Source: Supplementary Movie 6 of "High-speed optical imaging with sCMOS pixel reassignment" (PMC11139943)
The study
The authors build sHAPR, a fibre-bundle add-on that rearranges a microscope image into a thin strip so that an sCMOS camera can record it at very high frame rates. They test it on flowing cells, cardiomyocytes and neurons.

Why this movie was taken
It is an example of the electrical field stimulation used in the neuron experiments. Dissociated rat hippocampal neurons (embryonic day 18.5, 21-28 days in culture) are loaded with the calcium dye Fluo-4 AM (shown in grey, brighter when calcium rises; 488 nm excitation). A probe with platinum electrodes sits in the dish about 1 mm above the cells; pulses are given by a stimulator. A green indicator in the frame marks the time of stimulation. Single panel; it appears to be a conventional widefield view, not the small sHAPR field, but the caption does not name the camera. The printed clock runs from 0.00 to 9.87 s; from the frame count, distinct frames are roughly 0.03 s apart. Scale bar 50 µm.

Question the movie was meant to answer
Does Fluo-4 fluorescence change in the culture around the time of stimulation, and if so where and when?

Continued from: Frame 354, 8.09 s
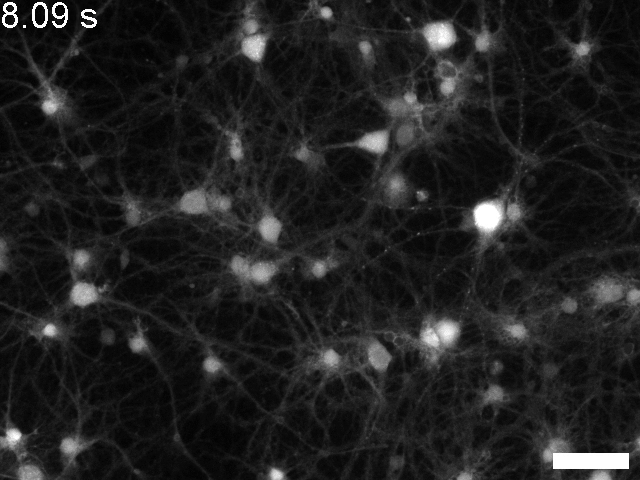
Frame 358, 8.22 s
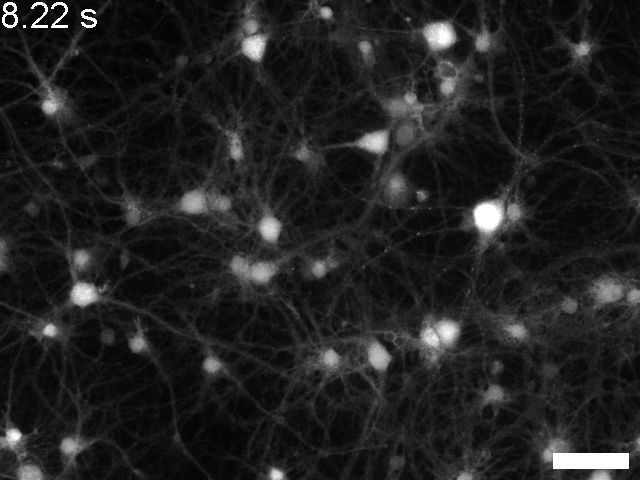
The neurons produce a late calcium step for the fourth trial running. Fluo-4 barely changes from 8.09 to 8.12 s, then jumps in a single frame at 8.15 s, about 0.13 s after the mark. The lower neuron right of centre again gains most: its soma edge fills in and its dendrites light up to the left and below. The middle neuron's dendrite fan and the far-left neuron's long process brighten in the same frame.

The last step has come roughly 0.10, 0.13, 0.10 and 0.13 s after the four marks, in the same cells, which points to a repeatable final spike or burst. What happens before it varies: one earlier rise and a pause after the first pulse, two even steps after the second, a steady climb after the third, and a large rise with a small second one here. Recurrent excitation through stable synapses could end up at a similar time by different routes, whereas a fixed, unmarked pulse train should give the same steps in every cell. That favours recurrent firing without proving it.

By 8.22 s the dendrites are fading while somata stay raised, so thin processes again clear first. Most star-shaped cells remain level.

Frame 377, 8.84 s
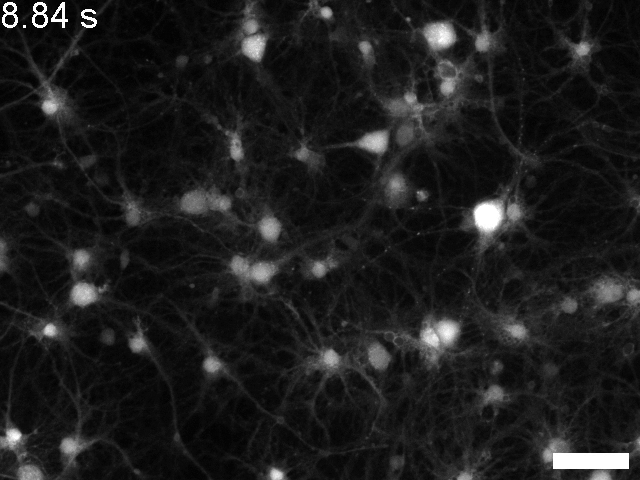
The neurons clear calcium after the fourth volley, with no further shared step and no new mark, so the late activity has again stopped within a few frames. Fluo-4 falls first in thin processes: the middle neuron's dendrite fan and the far-left neuron's long process lose most of their added signal by about 8.4-8.5 s, then sink slowly into the fading mesh.

The somata recover at different rates. The large soma left of centre and the lower neuron right of centre dim strongly, their angular edges giving way to rounded centres, the nucleus-last pattern seen after earlier pulses. The middle soma keeps slightly more of its gain, about a third, and the far-left soma the most, over two fifths. These cells may clear calcium more slowly, perhaps because of their volume, pumps or buffering.

The star-shaped cell beside the lower neuron shows its branches more clearly, mostly because the neuronal mesh around it fades. In the upper-left star-shaped cell, branches and then soma are coming down from the earlier slow event. Neither shows a new rise by 0.82 s after the mark, slightly earlier than the previous onset, so this does not yet test a link to stimulation.

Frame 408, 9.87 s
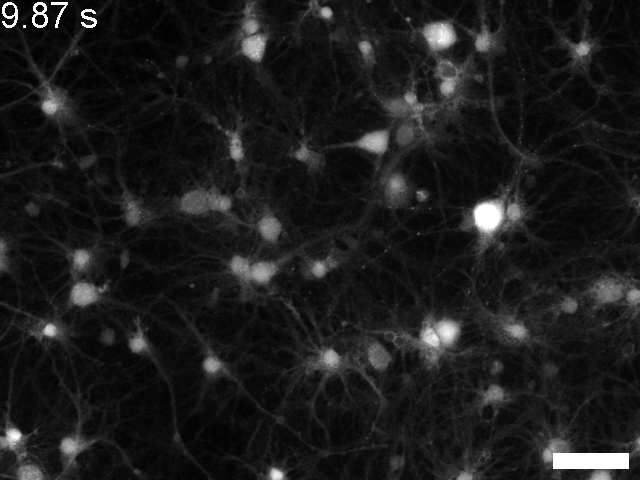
The neurons finish clearing calcium from the fourth volley, and the movie ends with most of the network close to rest. Fluo-4 in the neurite mesh and the long processes of the far-left neuron fades mostly by about 9.4 s, then nearly levels off, while the somata dim more slowly. The bright neuron at the top, right of centre, does not settle: it steps up at 8.88, 9.11, 9.31, 9.54 and 9.80 s and stays about a tenth brighter than before this pulse, so its own firing of about four events per second holds its calcium up.

The upper-left star-shaped cell offers a test. By 1.85 s after the mark, well past its earlier 0.9 s delay, its branches have not brightened again and have fallen to their lowest level. That weakens a fixed link to stimulation, although astrocyte responses can fail from trial to trial. Several other star-shaped somata end about 10-13% brighter than they began, after a slow creep; gradual glial calcium build-up or an effect of light on the dye could explain it.

Over four trials, fast network-wide rises followed every mark and none arose without one, although two neurons also fired by themselves. Whether the later steps reflect recurrent synapses or unmarked pulses remains open; blocking glutamate receptors would help separate them.

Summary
This mature hippocampal network is driven together when a field pulse depolarises it, and recovers between pulses. It enters the movie still clearing calcium from earlier activity. Marks at 0.59, 3.20, 5.51 and 8.02 s were each followed, from the marked frame on, by a Fluo-4 rise in the neurite mesh and in many angular neurons. Voltage-gated calcium channels opened by spikes probably supply the calcium, with synaptic input adding some.

Each rise came in bouts rather than one jump, and the last step fell 0.10-0.13 s after every mark (0.69, 3.33, 5.61 and 8.15 s). Shared firing then stopped. Thin processes lost about three quarters of their signal within 0.6-0.7 s, while somata, and probably nuclei, cleared more slowly. Between pulses two bright neurons on the right also fired unprompted, without recruiting the rest.

Most star-shaped cells, probably astrocytes, barely followed the pulses. The upper-left one had slow rises of its own, and from about 6.4 s one that moved from branches to soma.

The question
Yes: Fluo-4 changes around stimulation. It rises in the neurite mesh, dendrites and many neuronal somata, including most bright ones, while most star-shaped somata change by only a few percent. Onset came in the marked frame on all four trials, faintly on the first, and the peak about 0.1 s later. No network-wide rise occurred without a mark, but two neurons stepped up by themselves between marks, for example at 2.31, 3.07 and 4.42 s.

The movie answers where and when clearly, to about 0.03 s. It answers the cause only partly: four trials support evoked activity, but there is no spike-blocked control, and Fluo-4 cannot separate direct from synaptic drive.

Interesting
1. The response is a short burst. Its pattern varies: two rises, three even steps, a steady climb, then a large rise with a small and a large step. Different neurons favour different steps; the lower neuron right of centre leads early after the first pulse and is silent in the third marked frame. A fixed, unmarked pulse train should look the same each time, so recurrent excitation is more likely (moderate confidence); in other cultures late responses to brief wide-field stimuli depend on recurrent connections [PMC4838830]. In the study's own 100 Hz recording of another neuron, a single stimulation gave a single step (Movie 7), so a second bout is not inevitable. Recording the stimulator output and blocking AMPA and NMDA receptors would test this.

2. Single neurons can be followed without stimulation. The bright neuron at the top, right of centre, shows sawtooth steps of about 2%, up to four or five per second, and its dendrites rise with each. These are probably single spikes or pairs (fairly confident). Patch recording would calibrate them.

3. The upper-left star-shaped cell is fading at 0.00 s, rises slowly to about 4.1 s and again to about 7.1 s, with the soma following after the last rise, and does neither after the first and fourth pulses. A second star-shaped cell rises near 7.2 s too. Branch-to-soma order matches hippocampal astrocytes in vivo [PMC11089000]; a link to stimulation is unproven. An astrocyte marker, and recordings with and without pulses or IP3-receptor block, would test it.

4. Responding somata fill at the edge first and keep a rounded bright centre last: the edge halves in about 0.2 s, the centre in about 0.5 s. Nuclear calcium lagging cytoplasm is likely, as seen elsewhere [PMC9795003], though thickness contributes. Confocal imaging with a nuclear-targeted sensor would decide.

